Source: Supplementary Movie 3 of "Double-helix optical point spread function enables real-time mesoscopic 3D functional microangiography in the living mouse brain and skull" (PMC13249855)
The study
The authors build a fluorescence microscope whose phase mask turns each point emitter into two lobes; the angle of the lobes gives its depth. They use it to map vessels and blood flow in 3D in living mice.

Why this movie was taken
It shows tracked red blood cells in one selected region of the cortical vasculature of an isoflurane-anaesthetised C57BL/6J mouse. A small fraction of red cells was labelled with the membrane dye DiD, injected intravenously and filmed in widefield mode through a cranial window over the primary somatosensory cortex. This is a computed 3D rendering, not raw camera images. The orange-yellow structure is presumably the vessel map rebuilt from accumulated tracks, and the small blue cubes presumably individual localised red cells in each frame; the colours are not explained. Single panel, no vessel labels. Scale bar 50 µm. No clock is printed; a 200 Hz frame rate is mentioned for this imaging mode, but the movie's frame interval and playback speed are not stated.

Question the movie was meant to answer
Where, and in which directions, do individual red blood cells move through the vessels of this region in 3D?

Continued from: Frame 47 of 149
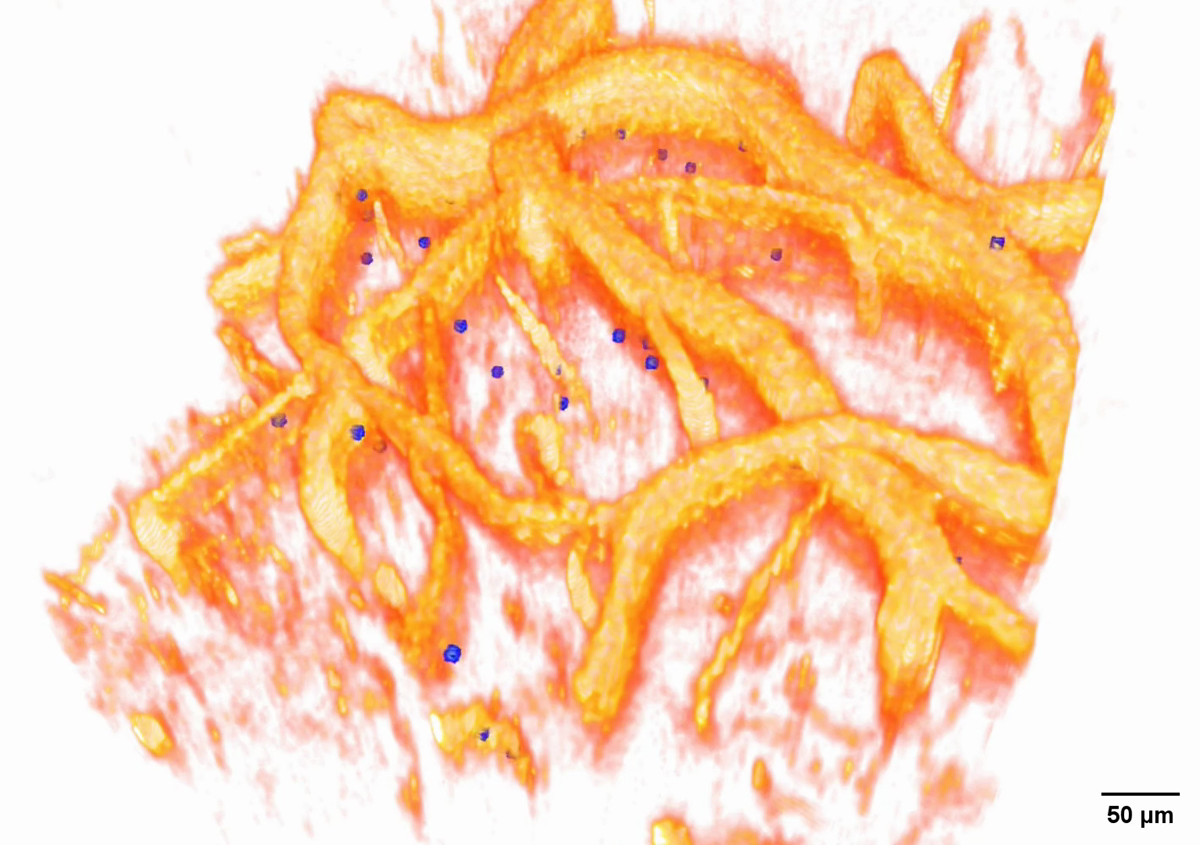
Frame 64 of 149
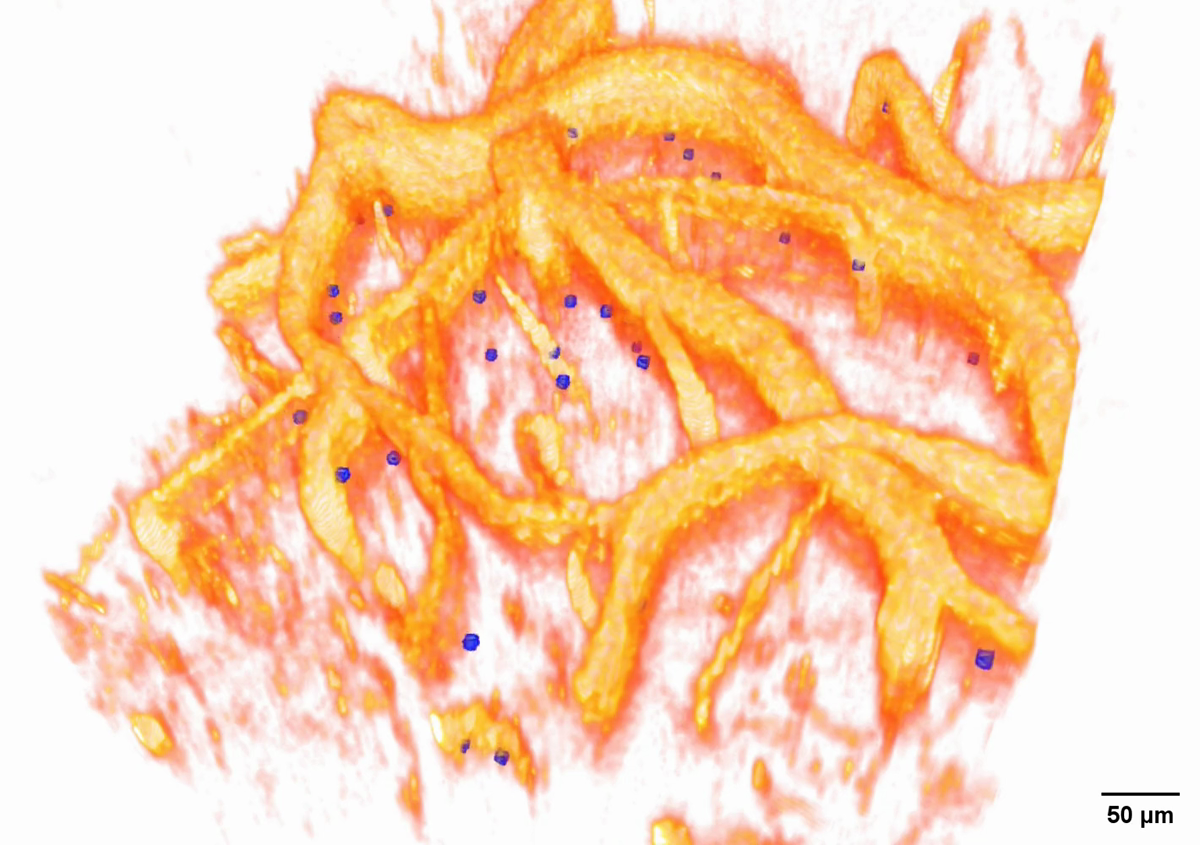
Blood runs down the inner side of the upper-left trunk as a file of three labelled red cells, the clearest evidence yet for that direction. Two travel about 65 µm; the leader goes about 50 µm before being lost. The display is held through the middle of the interval, so these moves took only seven updates. Two nearly overlap on the way, so identities could swap without changing the direction. Below the crossing, another cell descends about 28 µm, perhaps on the same route, while the lower one there still edges upward.

The outlying-branch cell gains another 13 µm toward that crossing. A tributary fits poorly with the branching artery I suggested, so the branch may join a different, overlapping vessel.

Left of the thin diving vessel, a cell shifts about 22 µm toward the central junction, and under the diagonal trunk another gains about 18 µm toward the same point, as converging drainage might produce. A cell between them appears only late and shows no direction. Beneath the top trunk, cells advance 16 to 31 µm away from the junction; the trailing cell closes on those ahead, which may be slowing or turning along the viewing axis.

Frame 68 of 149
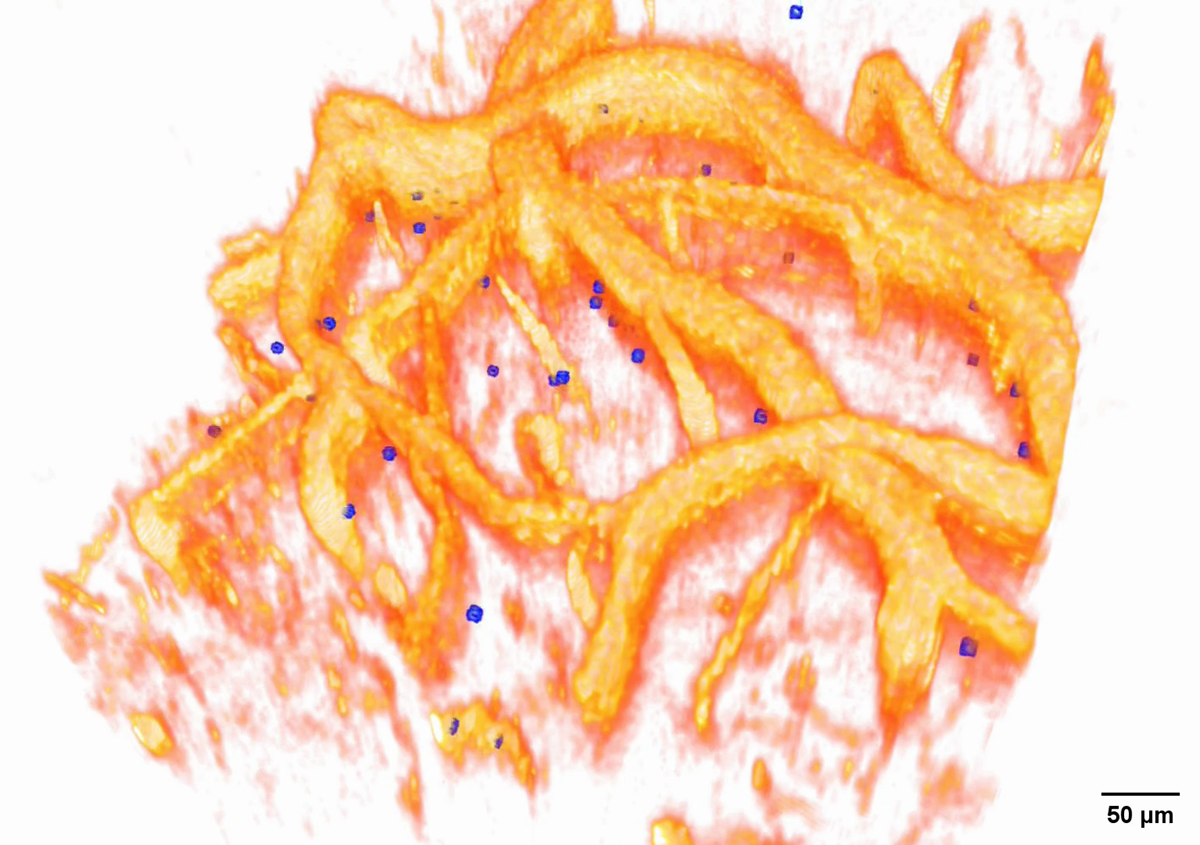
Blood still leaves the upper-left bend in two directions. Along the trunk's lower margin, two labelled red cells move about 17 and 24 µm toward the central junction, while on the inner descending limb one drops about 21 µm and another is lost at the crossing. Below it, a cell descends about 24 µm, dimming and reappearing as if it passes behind the vessel surface.

At the lower arch, a cell on the fork's side arm creeps steadily about 13 µm toward the stem, supporting the earlier inflow there. A cell just above the arch's crest shifts only about 6 µm toward the central junction, as slow flow would. Beneath the top trunk, cells continue away from the junction by about 8 to 12 µm, and the trailing one is lost.

The pair at the thin diving vessel's tip swings up and down with no consistent direction, as depth error would produce. Left of that vessel, however, the drifting cell gains another 10 µm or so toward the central junction, so the converging drainage still stands. A second cell appears farther out along the outlying branch, too briefly to show direction.

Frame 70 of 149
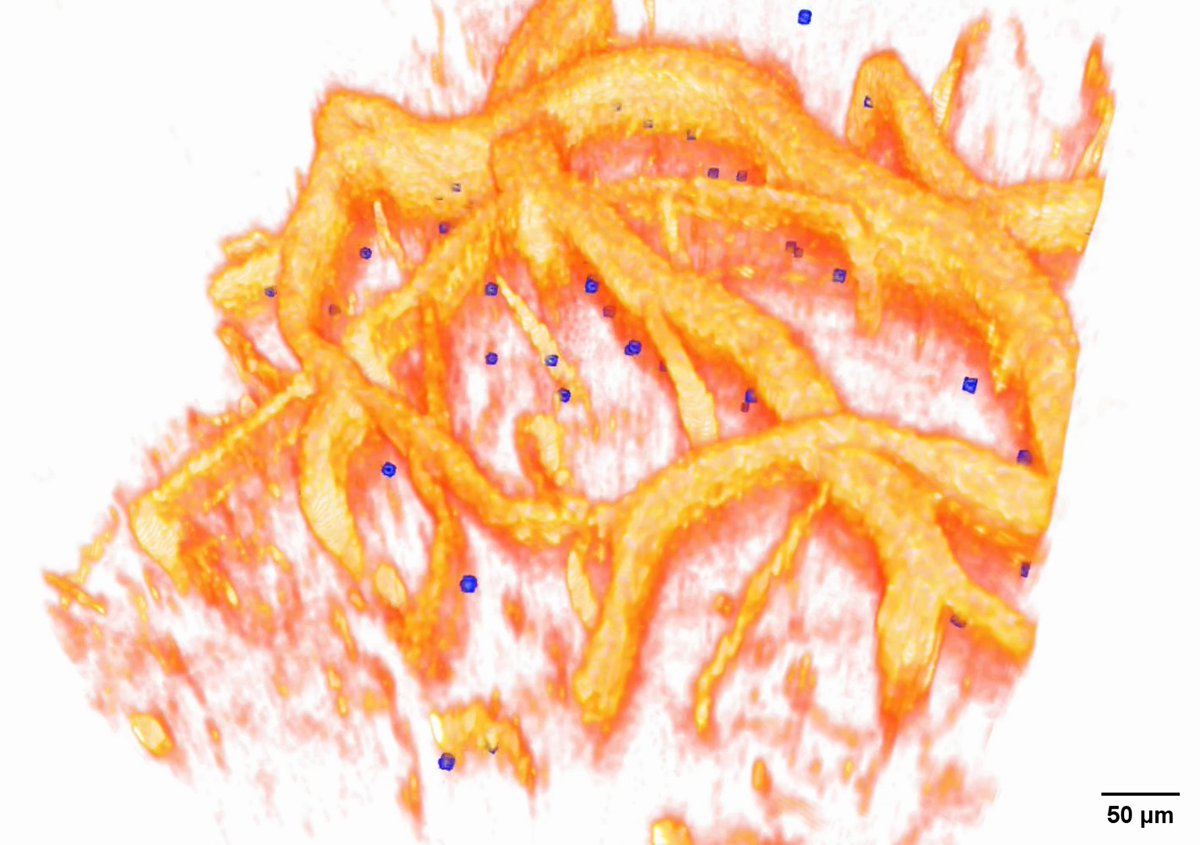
Blood keeps draining from the lower arch's side arm into its stem. The labelled red cell there advances another 18 µm or so in two steps along its earlier course, dimming as it nears the vessel. This strengthens the inflow reading, though not the vein identity.

The upper-left flow still diverges: one cell drops about 23 µm along the inner descending limb, mostly in the first step, while another shifts about 16 µm along the lower margin toward the central junction. Both cells in the outlying branch are lost.

Beneath the top trunk, several cells edge about 4 to 10 µm away from the junction, a small advance that matches the file's steady pace over only two updates and suits slow flow in a small vessel. Motion partly along the viewing axis would also fit.

The pair beside the thin diving vessel separates, each moving roughly 12 µm in opposite directions, so a single direction of flow remains unsupported. Below the crossing, one cell is lost and another shifts back by no more than depth scatter, adding little to that descending route.

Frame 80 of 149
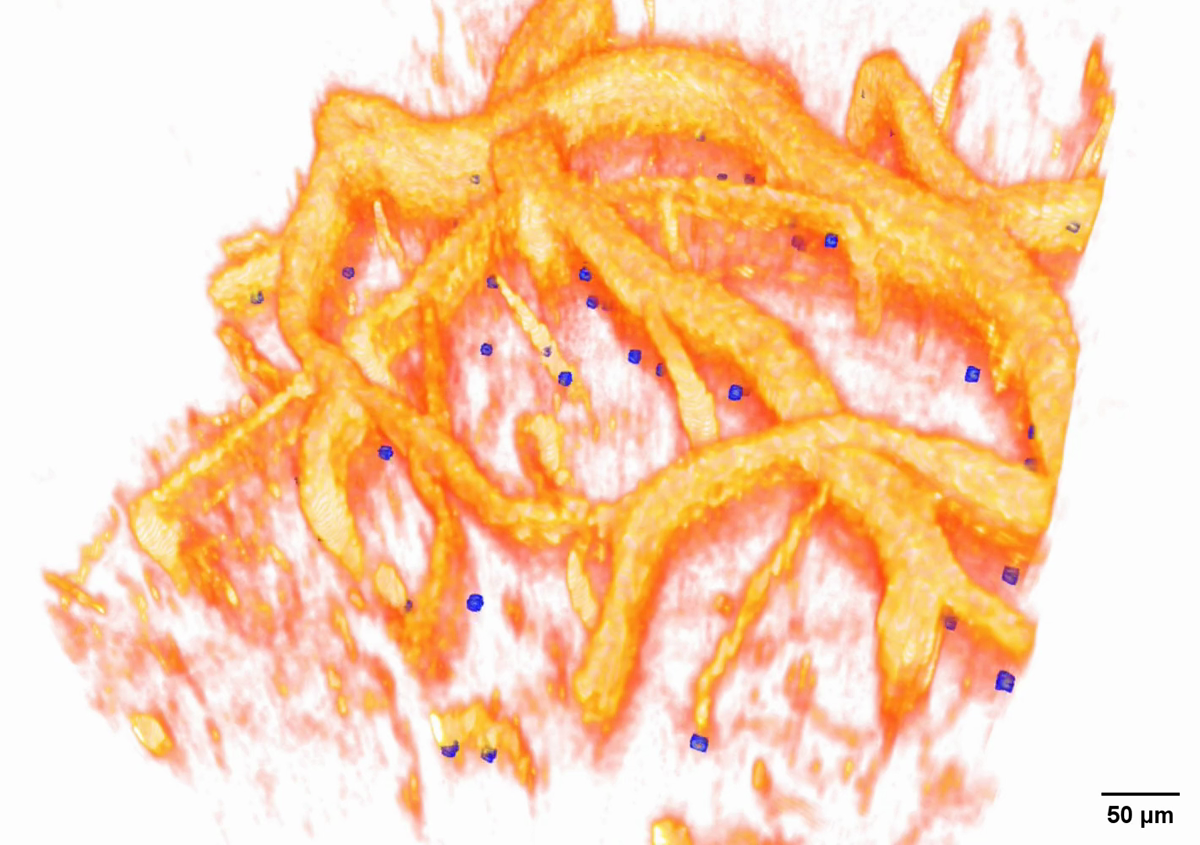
Blood around the side arm of the lower arch shows no clear change in pace, because the display updates only twice here and is held between. The labelled red cell that was draining into the stem ends about 5 µm from where it was. A second just above the side arm edges about 10 µm stemward, and a newly seen one below it shifts 6 µm the same way. Such short moves over two updates fit continued slow inflow but add only weak support.

The upper-left flow still diverges: one cell descends about 17 µm along the inner limb while another gains about 13 µm toward the central junction. In the gap beneath the top trunks, a cell swings up toward the overlying vessel after dipping just before; its net progress is about 8 µm toward the central junction, and the swing is probably depth error. The file nearer the junction creeps 3–7 µm outward.

Below the crossing, one cell rises about 11 µm while a deeper one drops about 20 µm and rebounds. Both moves lie along the direction of depth scatter, so they neither support nor refute the descending route. Cells beside the thin diving vessel rise 4–11 µm, too little to establish flow.

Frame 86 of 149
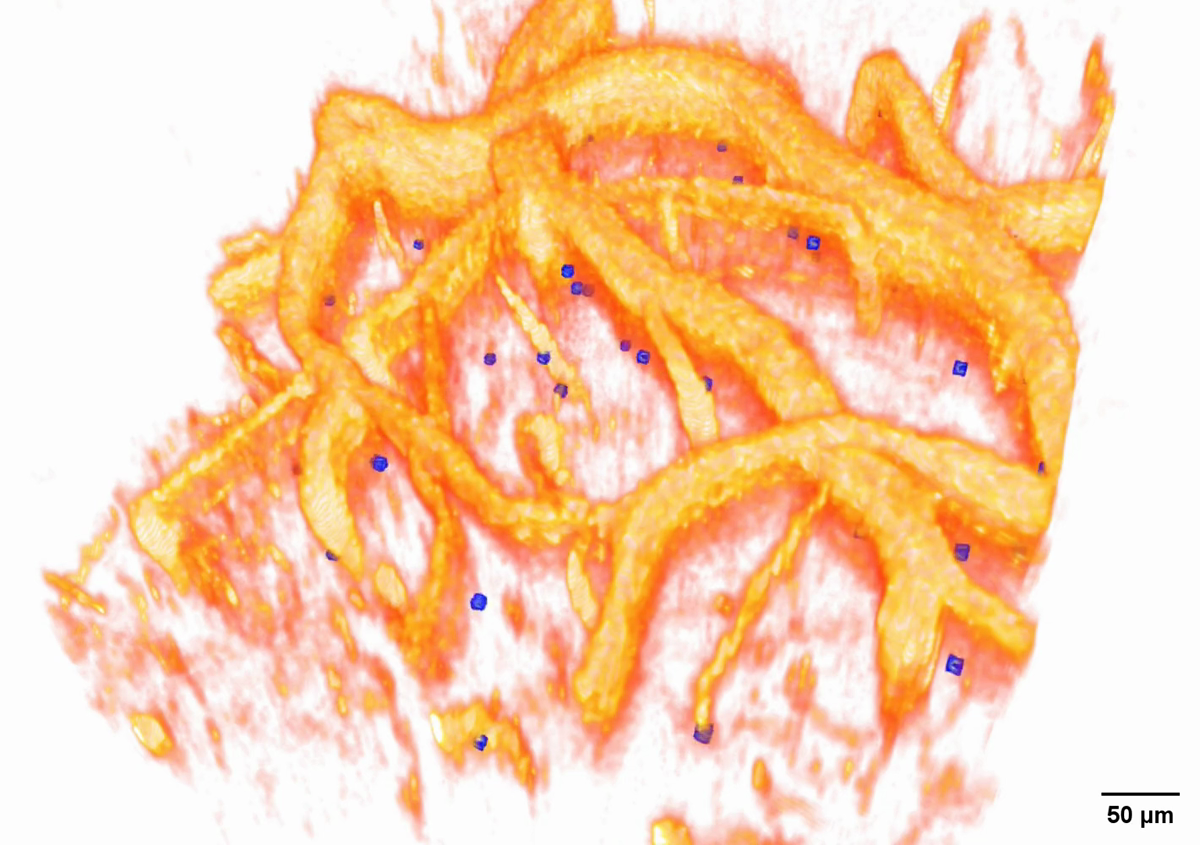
Blood is running toward the lower arch's stem along two separate paths flanking its side arm. The labelled red cells above and below that arm travel about 35 and 33 µm stemward in gradual steps. A third cell, closer in, fades at the stem's edge. The moving pair run roughly parallel, about 70 µm apart, which suggests two small inflowing vessels rather than the side arm alone; neither is seen to join the stem.

Under the diagonal trunk, at least five cells shift about 9 to 19 µm toward the central junction, now the best support for slow directed flow there. One starting beyond the thin side vessel reaches it.

On the inner descending limb, a cell drops about 39 µm before being lost; the cell there now is a later arrival. Close beneath the top trunk, the file's leader is lost and its follower advances about 10 µm away from the junction, so the outward flow holds. Farther out, in the gap beneath the thinner trunk, another cell moves about 12 µm the opposite way, toward the junction, so that gap probably contains a separate vessel.

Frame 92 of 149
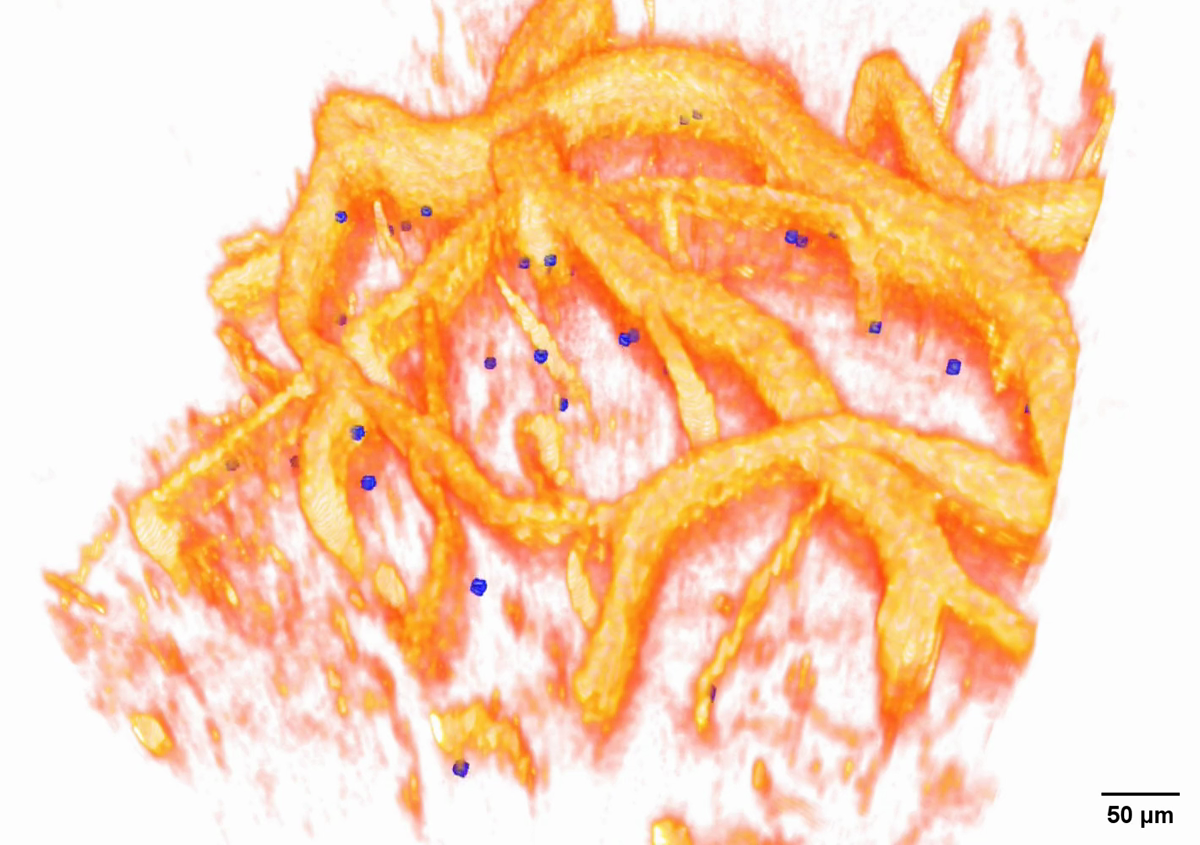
Blood is probably climbing the thin oblique branch beneath the lower arch: one labelled red cell rises about 26 µm along it toward the arch, dimming as if passing behind the vessel. If the branch joins there, it is another inflow, which would suit a vein. Of the two cells flanking the side arm, the one below nears the stem's edge and is lost, while the one above cannot be followed securely, so actual entry remains unseen.

Along the upper-left trunk's lower margin, a cell advances about 38 µm toward the central junction over consecutive steps, while another on the descending limb drops about 12 µm with a brief rebound. The divergence holds, though descent is weak here.

Left of the thin diving vessel, one cell stays within about 3 µm throughout, as does another in the gap beneath the top trunk: probably stalled or very slow capillary cells, although axial motion could hide flow. The drift under the diagonal trunk is less uniform than I said: one cell of the outer group barely advances, and matches nearer the junction are uncertain.

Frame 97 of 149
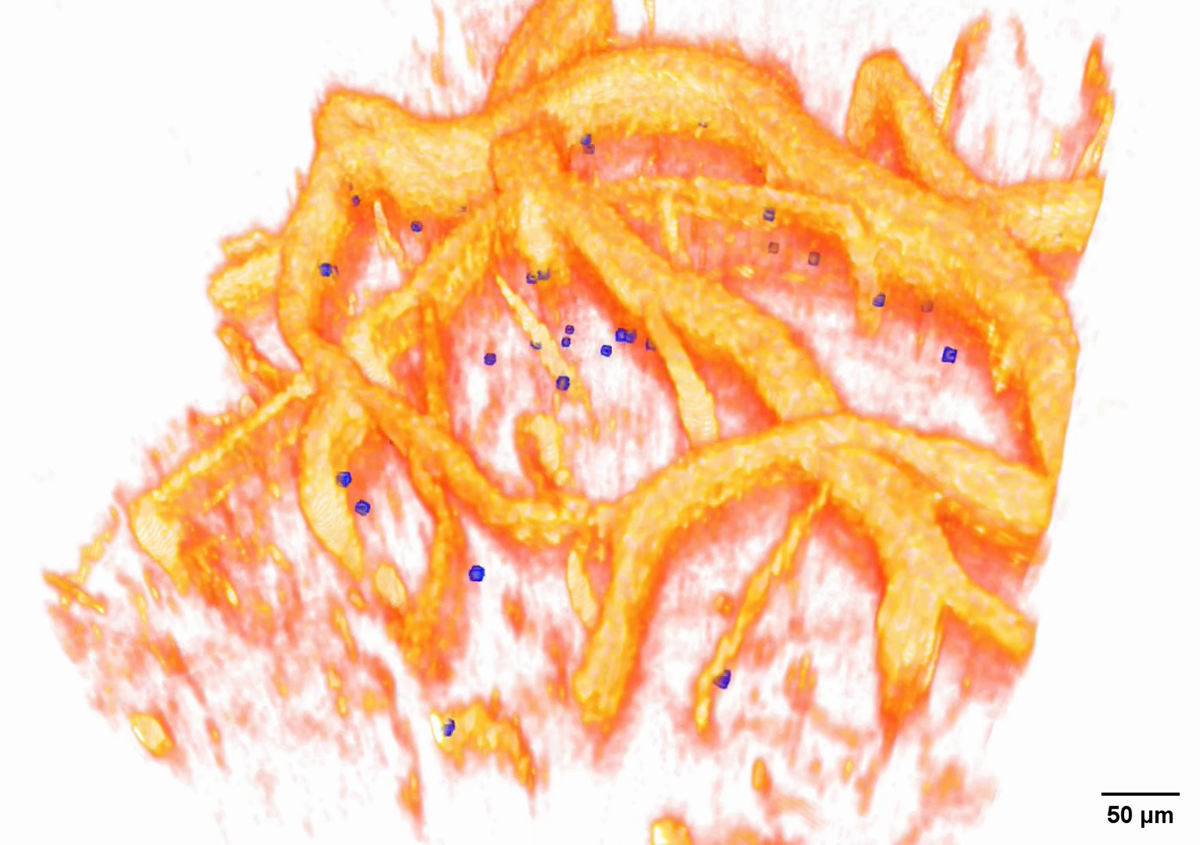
Red cells in the gap beneath the top trunks are moving in opposite directions. Two labelled cells that nearly overlapped separate gradually, one travelling about 21 µm toward the central junction and the other about 13 µm away. They probably occupy different small vessels overlapping in this view; the inward one continues the movement seen in this gap before.

Blood still descends beside the upper-left trunk: one cell drops about 35 µm, but a fainter one below it rises about 18 µm before being lost, perhaps in another vessel or through depth error. Below the crossing, two cells descend about 31 and 17 µm, so the descending route regains support, though much of the larger drop comes in the last step. Along the trunk's lower margin, one advances about 17 µm toward the junction.

Under the diagonal trunk, the leading cell advances only about 13 µm toward the thin diving vessel, with others following, consistent with slow flow. The cell left of that vessel still holds its place. On the lower arch's oblique branch, a cell climbs roughly 12 µm, modest support for inflow.

